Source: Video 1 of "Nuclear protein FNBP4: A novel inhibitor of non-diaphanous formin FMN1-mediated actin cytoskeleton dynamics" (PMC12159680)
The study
The authors mix purified proteins in vitro to test whether the formin-binding protein FNBP4 affects what the formin FMN1 does to actin. Actin comes from rabbit muscle; the FMN1 and FNBP4 fragments are made in bacteria. No cells are present in this assay.

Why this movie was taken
It is the actin-only control for a series of movies with FMN1 and/or FNBP4 fragments added. Monomeric actin (2 µM) was converted to Mg-actin and put in polymerization buffer, rhodamine-phalloidin (which binds and labels filamentous actin) was added for 30 s, and the mix was diluted in TIRF buffer containing methylcellulose and imaged on poly-L-lysine-coated glass. TIRF shows only fluorescence close to the coverslip. Single panel, greyscale: bright signal is rhodamine-phalloidin-labelled actin. One image every 10 s for 10 min (61 images); the printed clock runs from 00:00 to 10:00 (min:s). Zero on the clock is the start of imaging, not necessarily of polymerization. 100x objective, room temperature. Scale bar 10 µm.

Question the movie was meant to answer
What does actin do by itself under these conditions, in terms of the number and length of filaments over 10 min?

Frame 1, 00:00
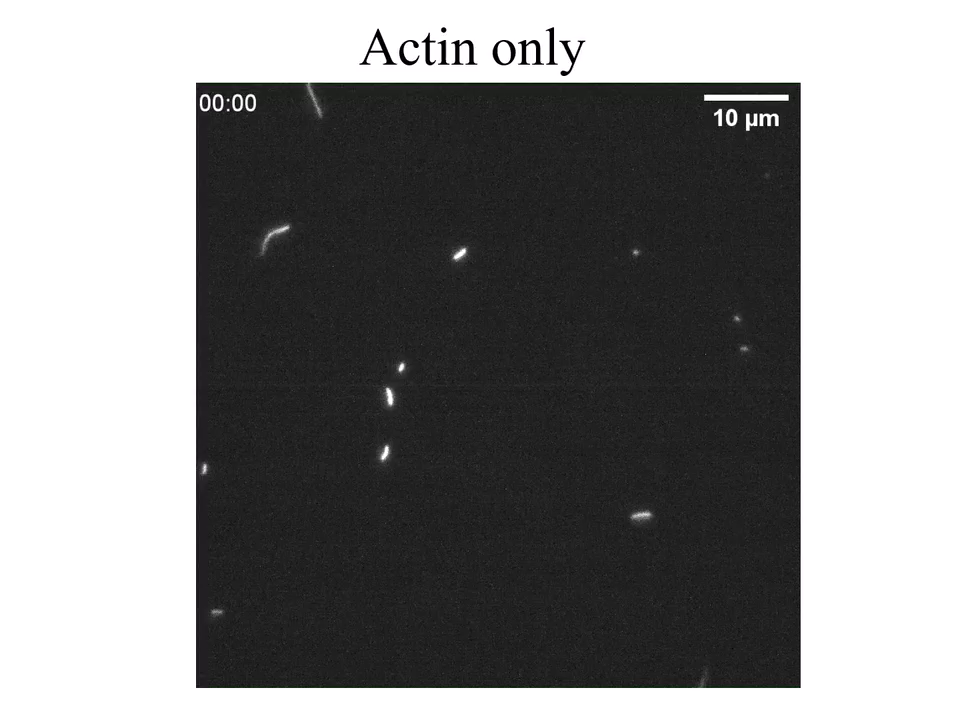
Purified actin is being left to assemble alone, with no formin to nucleate filaments or stay on their growing ends. From other work, spontaneous nucleation is the slow step because actin dimers and trimers fall apart easily. Once a nucleus survives, ATP-actin adds quickly, mainly at the barbed end, until free monomer falls toward the critical concentration. Rhodamine-phalloidin reports only polymer, and it also slows subunit loss and can favour nucleation, so this is phalloidin-stabilised actin rather than bare actin. Methylcellulose crowds filaments toward the coverslip and poly-L-lysine holds them there. The movie asks how many filaments appear and how far they lengthen, the baseline for adding FMN1 and FNBP4.

Actin has already polymerised before the clock starts, and about a dozen structures lie on the glass in a field roughly 70 µm wide. Because TIRF reports only polymer close to the coverslip, this sparse set does not say how much nucleation has occurred in the solution above. Most are dots or short rods up to about 2 µm long, while one bent filament reaches 4 to 5 µm and others run out of the field. Staggered nucleation could give this mix, but so could breakage during mixing or short pieces reaching the glass first. The shortest rods are often brighter than the long filament, so they may be small bundles or more heavily labelled polymer. A single frame cannot show whether any of them is growing.

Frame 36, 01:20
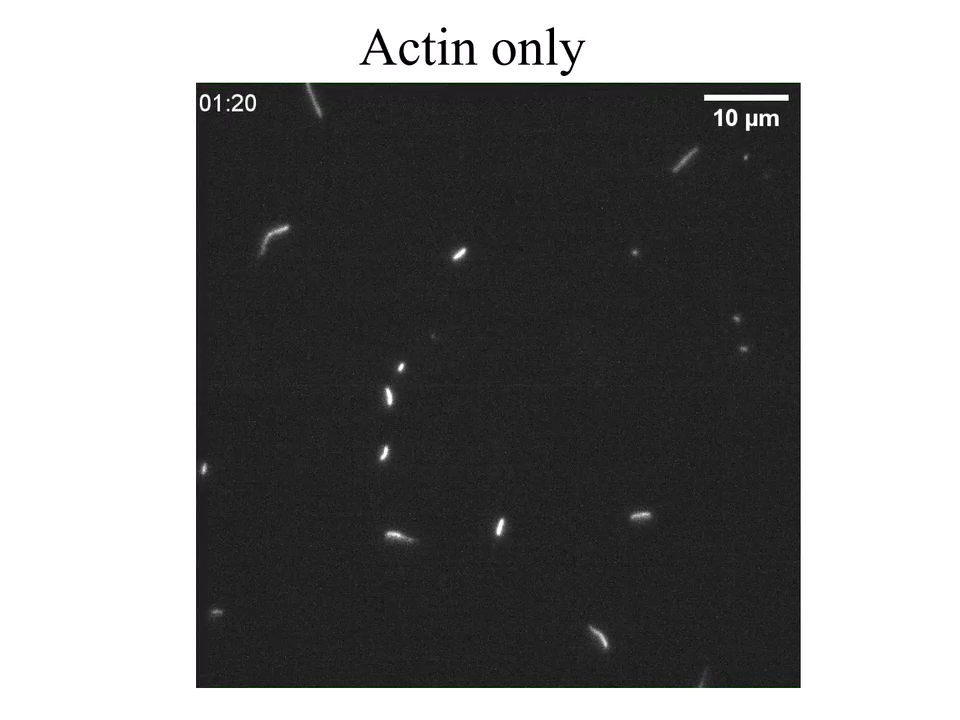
Actin polymer is mainly being captured from solution onto the poly-L-lysine surface, rather than growing there. Four new filaments or rods, about 2 to 4 µm long, appear: two by 00:10, an oblique one by 00:30 and another by 00:50. Three arrive at full length between consecutive images, 10 s apart, and then stay the same. The oblique one probably attached end first, since a faint spot marks one of its ends at 00:20 and the whole filament, about 4 µm, is down at 00:30. Growing that far in 10 s would need well over 100 subunits per second, whereas 2 µM actin typically adds about 20, and fewer after dilution. Two faint dots also appear and could be small fragments, tethered ends or new nuclei.

Filaments already attached do not lengthen measurably in 80 s, probably because dilution left little free monomer, though surface-held ends could contribute. Phalloidin would explain why they do not shrink either. The rising count therefore mostly reports landing, and weakens my earlier reading of the length mix as staggered nucleation.

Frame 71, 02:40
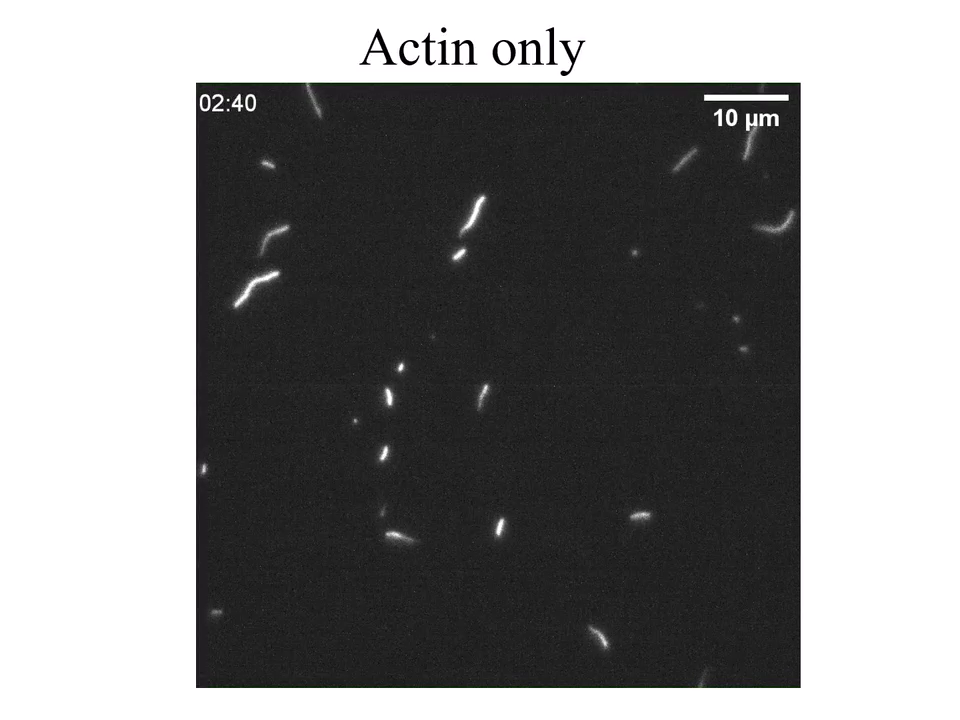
Preassembled actin keeps landing on the surface, and several filaments now attach end first. One arrives by 01:30, a bright filament about 5.5 µm long by 01:50, a shorter filament and a faint short piece by 02:00, then two dots by 02:30 and two long filaments and a short rod by 02:40.

The longest so far, nearly 7 µm, lies across the site of one of the 02:30 dots, so within 10 s it extended from a spot about 1 µm long. Monomer addition would need about 200 subunits per second, so the free part of an anchored filament probably settled. The filaments of 01:30 and 02:00 likewise extend from dots seen 10 s earlier. The 01:20 dot was therefore probably a tethered end rather than a nucleus. The other dot of 02:30 stays a dot.

Attached polymers again neither lengthen measurably, shrink nor detach. Longer newcomers could mean that free filaments are still elongating or annealing in solution, or simply that long filaments diffuse down more slowly. The two brightest are probably bundles, which methylcellulose crowding can favour, although uneven phalloidin labelling is possible. Rising count and length on the glass thus cannot be read directly as nucleation and elongation rates.

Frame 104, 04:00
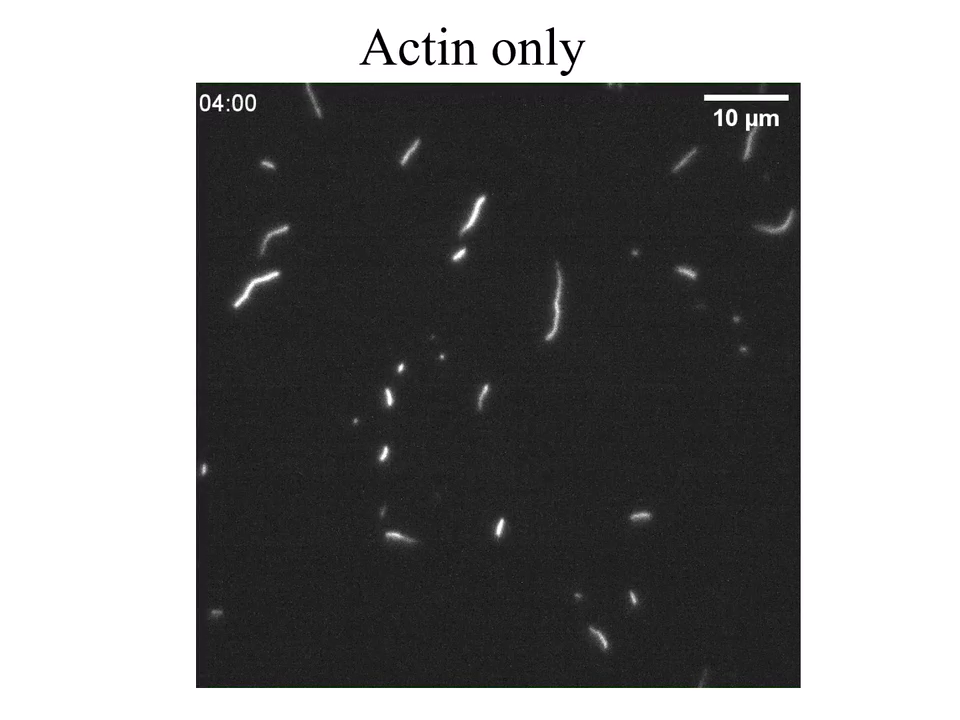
Actin polymer is still being captured from solution, and one long filament now shows a stepwise attachment. Nothing clear lands until after 03:00. By 03:10 a filament about 4 µm long lies on the glass, and by 03:20 it has extended from one end to about 9 µm, the longest complete filament so far. It then stays that length. Monomer addition would need nearly 200 subunits per second followed by an abrupt stop, so the free part of a longer filament probably settled progressively. A second filament joining end to end is also possible: a slight kink sits near the former end, but the images cannot separate the two.

A filament nearly 4 µm long also lands by 03:20. A dot that sticks by 03:20 becomes a shorter rod of about 2.5 µm by 03:30, another end-first capture. Another short rod and two dots are down by 03:50. The dots could be fragments, tethered ends or new nuclei.

Filaments already in place still hold their length, so the surface population gains polymer mainly by adding filaments, with no measurable elongation of individual ones.

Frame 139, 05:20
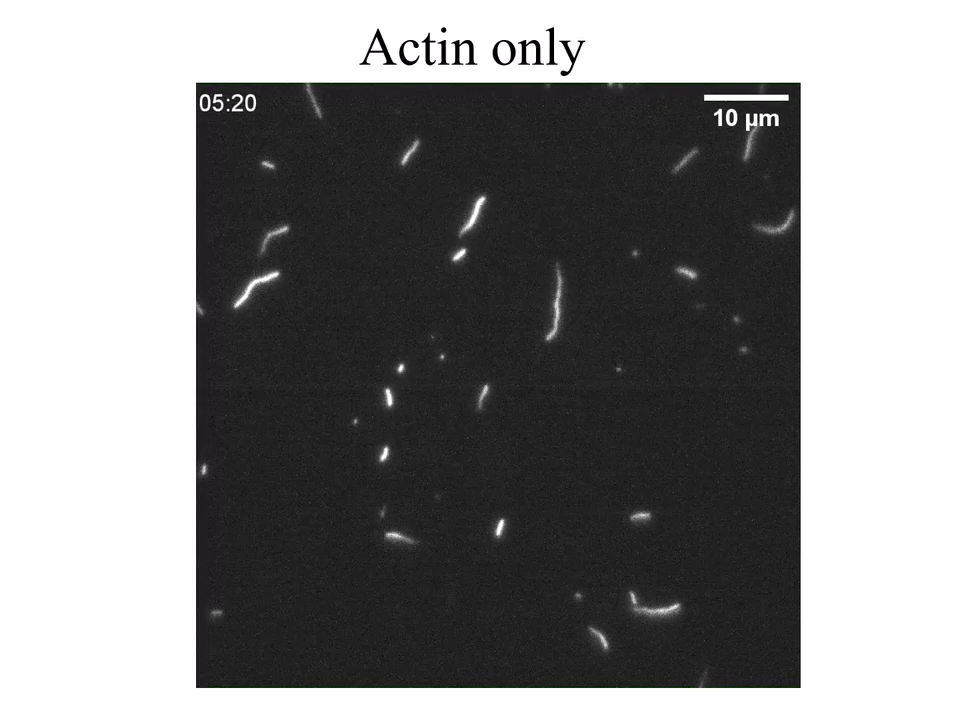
Capture of preassembled actin continues but slows, with one clear landing inside the field. Between 04:00 and 04:10 a gently curved filament nearly 6 µm long appears beside a rod already on the glass, then keeps its length through 05:20. Growing that much in 10 s would need about 200 subunits per second, so monomer addition is again ruled out.

The newcomer meets the rod's end at a sharp angle. The rod may have been the tethered end of a longer filament whose remainder then settled, but actin is stiff at this scale, so a separate filament landing against it is at least as likely. True branching is not expected without Arp2/3 complex.

Otherwise only a short piece at the field's edge by 05:00 and a faint dot by 05:20 are added. The capturable filaments near the glass may be running down, though so few events could also be chance. Attached filaments still neither elongate nor shorten measurably.

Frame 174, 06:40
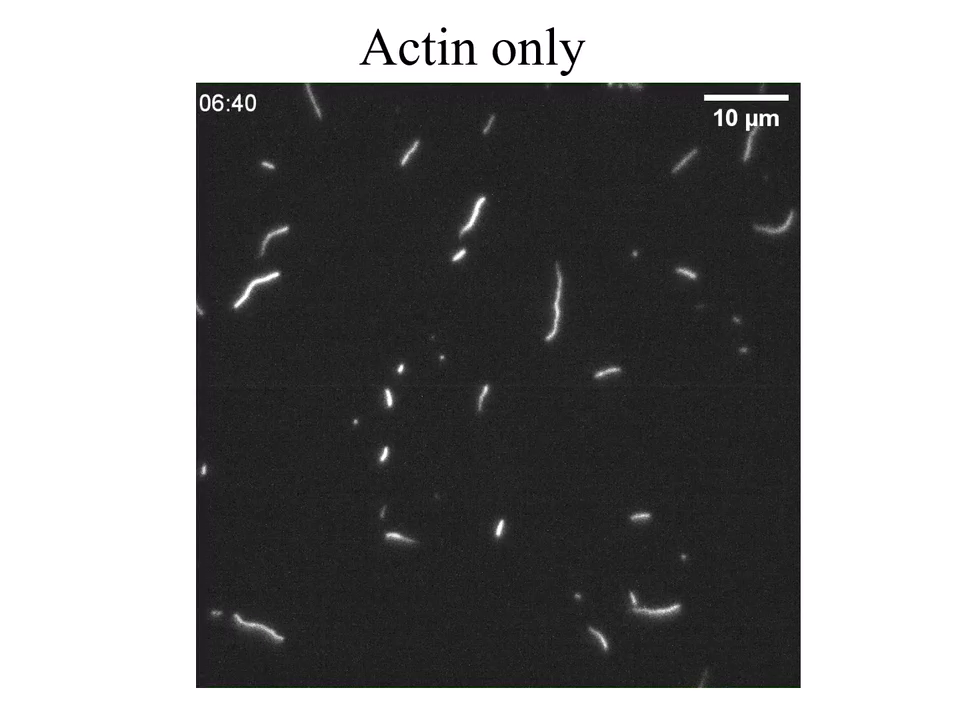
Preassembled actin keeps landing on the glass: three more filaments and a dot arrive over this interval. The lull I noted before 05:20 was therefore probably chance, and the pool of capturable filaments is not yet exhausted.

By 05:30 a filament about 3 µm long extends from the faint dot seen at 05:20, so that dot was most likely a tethered end whose free part then settled. A dimmer piece of roughly 2 to 2.5 µm follows by 05:40. Near the field's edge a short piece under 2 µm sticks by 05:50, and by 06:00 it has become the end of a filament over 6 µm long. Adding those 5 µm from monomer in 10 s would need nearly 200 subunits per second, so this too fits capture in two steps better than growth. The dot arriving by 06:10 stays a dot through 06:40, and could be a fragment, a tethered end or a nucleus that is not elongating.

Filaments already attached hold their length, as expected if little free monomer remains and phalloidin prevents loss. All three newcomers also stay the same length once fully down.

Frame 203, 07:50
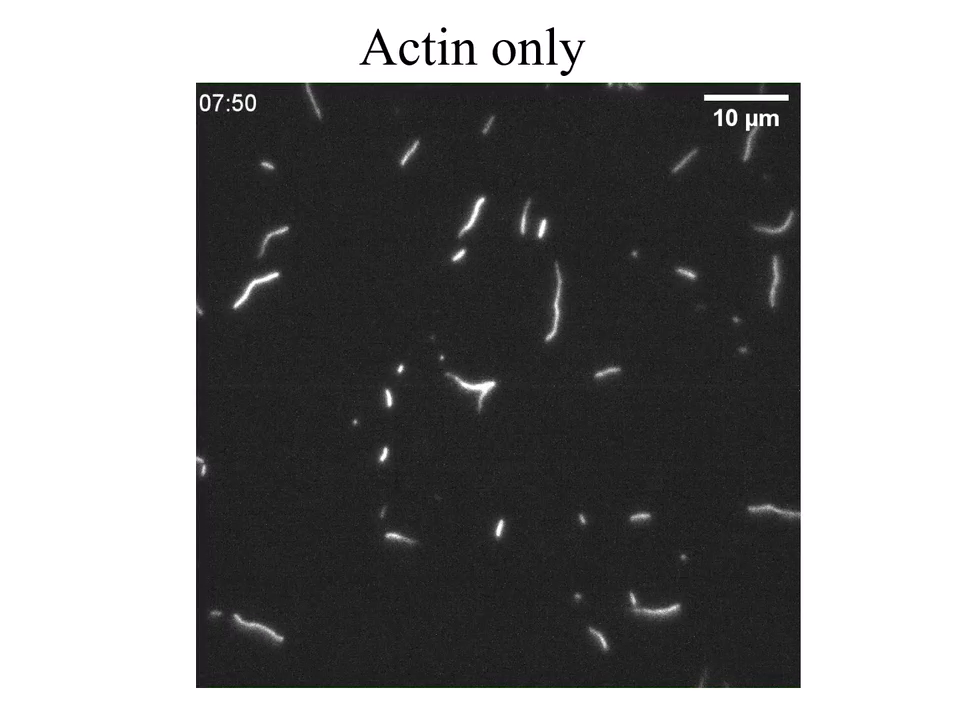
Preassembled actin now lands faster than in the last two intervals, which argues against the supply near the glass running out, although the counts are small. After a dot sticks by 07:00, a filament about 4 µm long extends from it by 07:10, matching the earlier end-first attachments. A small piece also settles at the field's edge by 07:10. A bright short rod and a smaller one follow by 07:20, then a filament about 6 µm long by 07:40 and a thick, bright structure of similar length by 07:50.

The thick structure lies across the end of an existing rod. It is probably a bundle, and because both it and the short rod arrive already bright, bundling or heavier labelling likely occurred in solution. The Y-shape is best read as a landing contact, not branching.

Elsewhere at the edge, a filament of about 3.5 µm lands by 07:10, holds its length through 07:40, then reaches at least 6 µm and runs out of the field by 07:50. That needs roughly 100 subunits per second after a pause of 30 s, so a free part probably settled, though end-to-end joining is possible. Other attached filaments still do not measurably elongate.

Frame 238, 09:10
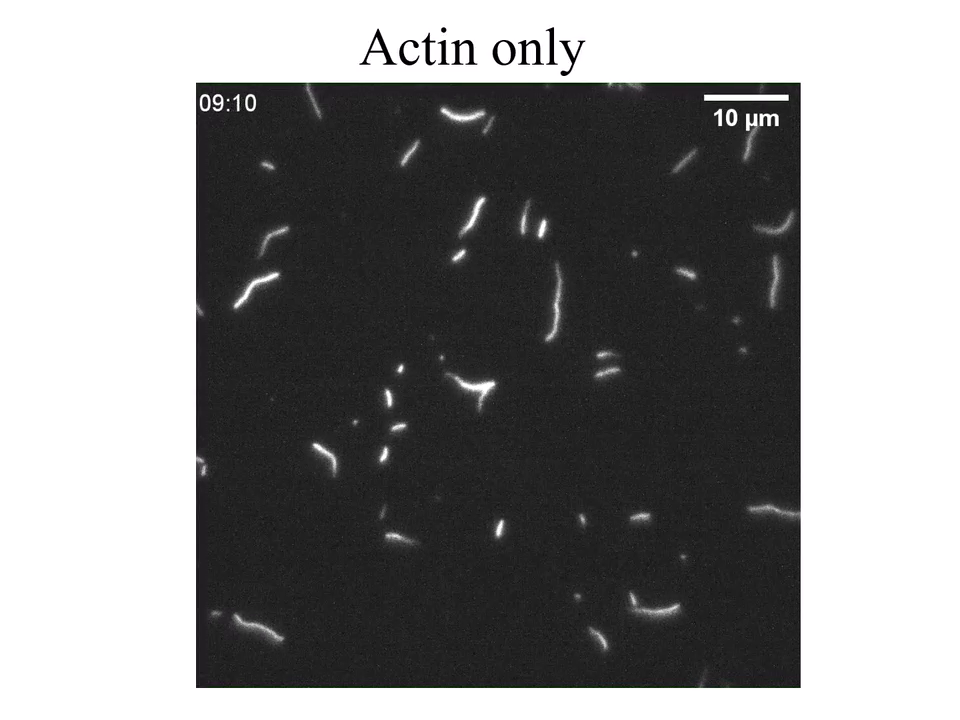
Preassembled actin keeps landing on the glass, with four clear additions by 08:40 and none afterwards. A piece about 2.5 µm long settles beside a similar short filament by 08:00. A bright curved filament of 5 to 6 µm and a bent one of 4 to 5 µm both arrive between 08:10 and 08:20, then a rod just under 2 µm by 08:40. The curved one would need nearly 200 subunits per second to grow in that 10 s gap, so capture again fits better.

Phalloidin-actin is stiff over these lengths, so the bends were probably thermal shapes pinned as successive points stuck to poly-L-lysine. The bent filament fades toward one end, perhaps because it is bundled along only part of its length, is unevenly labelled, or lies farther from the glass there.

All four keep their length once down, and older filaments neither measurably elongate nor shorten. More than 40 structures, dots included, now lie on the glass, mostly through accumulation. The 30 s without a clear landing is too brief to indicate depletion.

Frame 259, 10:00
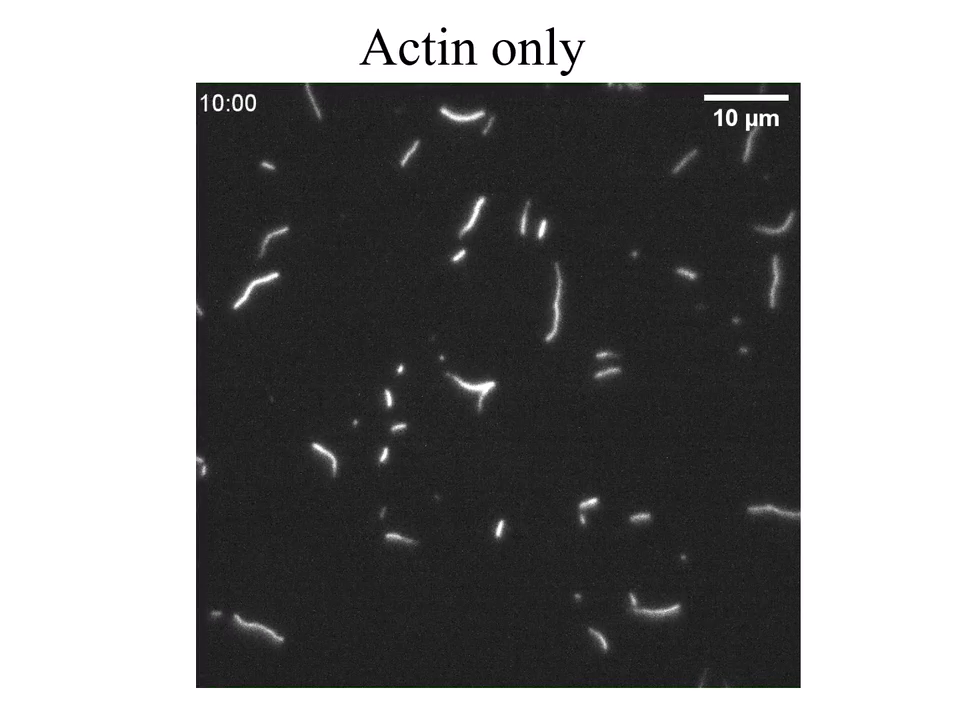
Capture of preassembled actin continues at a low rate, with one clear landing inside the field in the last 50 s. Between 09:20 and 09:30 a bright rod of about 2 µm settles against the end of an older short piece, then keeps its length through 10:00. Monomer addition would need over 70 subunits per second and a sudden stop, so it probably formed in solution. Its brightness suggests a small bundle or denser labelling, and the angled contact need not be branching.

Over 10 min, structures on the glass rise from about a dozen to more than 40, mostly pieces of 1 to 6 µm with one near 9 µm, while attached filaments neither measurably elongate nor shorten. One qualification to my earlier notes: new growth is visible only if enough free rhodamine-phalloidin remains to label it, so unlabelled elongation could be missed. This baseline therefore reflects assembly before capture plus landing efficiency, and formin effects on number or length should be read against both.

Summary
Purified actin nucleates slowly, elongates while monomer is plentiful, and stops near the critical concentration. Phalloidin stabilises and labels the polymer; methylcellulose and poly-L-lysine bring it down and hold it. At 00:00 about 14 structures, mostly dots and rods up to 2 µm, are already on the glass. Afterwards, filaments and probable bundles are mainly captured from solution. Long ones (5.5 to 7 µm) appear at 01:50 and 02:40. One extends from about 4 to 9 µm between 03:10 and 03:20, then stops. More land through 05:20 and 07:50, and the last clear one by 09:30. Each appears or extends within one 10 s interval, and the longer ones much faster than monomer addition at 2 µM or less could build them. About ten attach in two steps, a dot or short piece first and the rest in a later image. Once fully down, filaments neither measurably elongate, shorten nor detach. Counting faint dots and edge pieces, roughly 50 structures are present at 10:00.

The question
The movie answers the question partly. Under these conditions actin alone yields a sparse population: structures on the glass rise from about 14 to roughly 50 in 10 min. Most stay between 1 and 6 µm, with one near 9 µm, and attached filaments hold their length. The visible outcome is therefore clear. The underlying rates are not, because rising number mainly reports landing of polymer made elsewhere. Unlabelled growth could also be missed. In the companion movies, the FNBP4 WW1-WW2 field looks similarly sparse, while the FMN1 FH1-FH2 field becomes denser with longer filaments. Formin effects on number or length need this control, several fields and a check on capture efficiency.

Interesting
Many arrivals are longer than most of the set at 00:00, yet among the arrivals length does not rise from early to late. That gives no sign of continued elongation or annealing in solution during imaging, though about 30 arrivals in one field could miss a modest trend. The short first set may be pieces that diffuse down faster or were broken in mixing. Fixing solution samples over time would separate growth from settling, and mixing two colours of preformed filaments would expose annealing.

Some structures arrive much brighter per unit length than others, such as the thick one by 07:50. Methylcellulose bundles actin above about 0.2% in denser solutions (PMC2443286), but its concentration here is not given. Phalloidin at substoichiometric dose binds unevenly along filaments (PMC12305204), which may add to the variation. Directly labelled actin, calibrated single-filament intensity, less methylcellulose or electron microscopy would test this.

Two-step capture suggests that a filament is first held at one point and then laid down, usually within 10 s, though one at the field's edge paused for at least 30 s. I am fairly confident that this is not growth, but less sure that the later part always belongs to the same filament. Imaging several times per second would show the free part swinging before it settles, and two colours would expose end-to-end joining. Newcomers also sometimes settle against older pieces (04:10, 07:50, 08:00, 09:30), but no more often than random placement would predict, so neither attraction nor branching is needed to explain it.

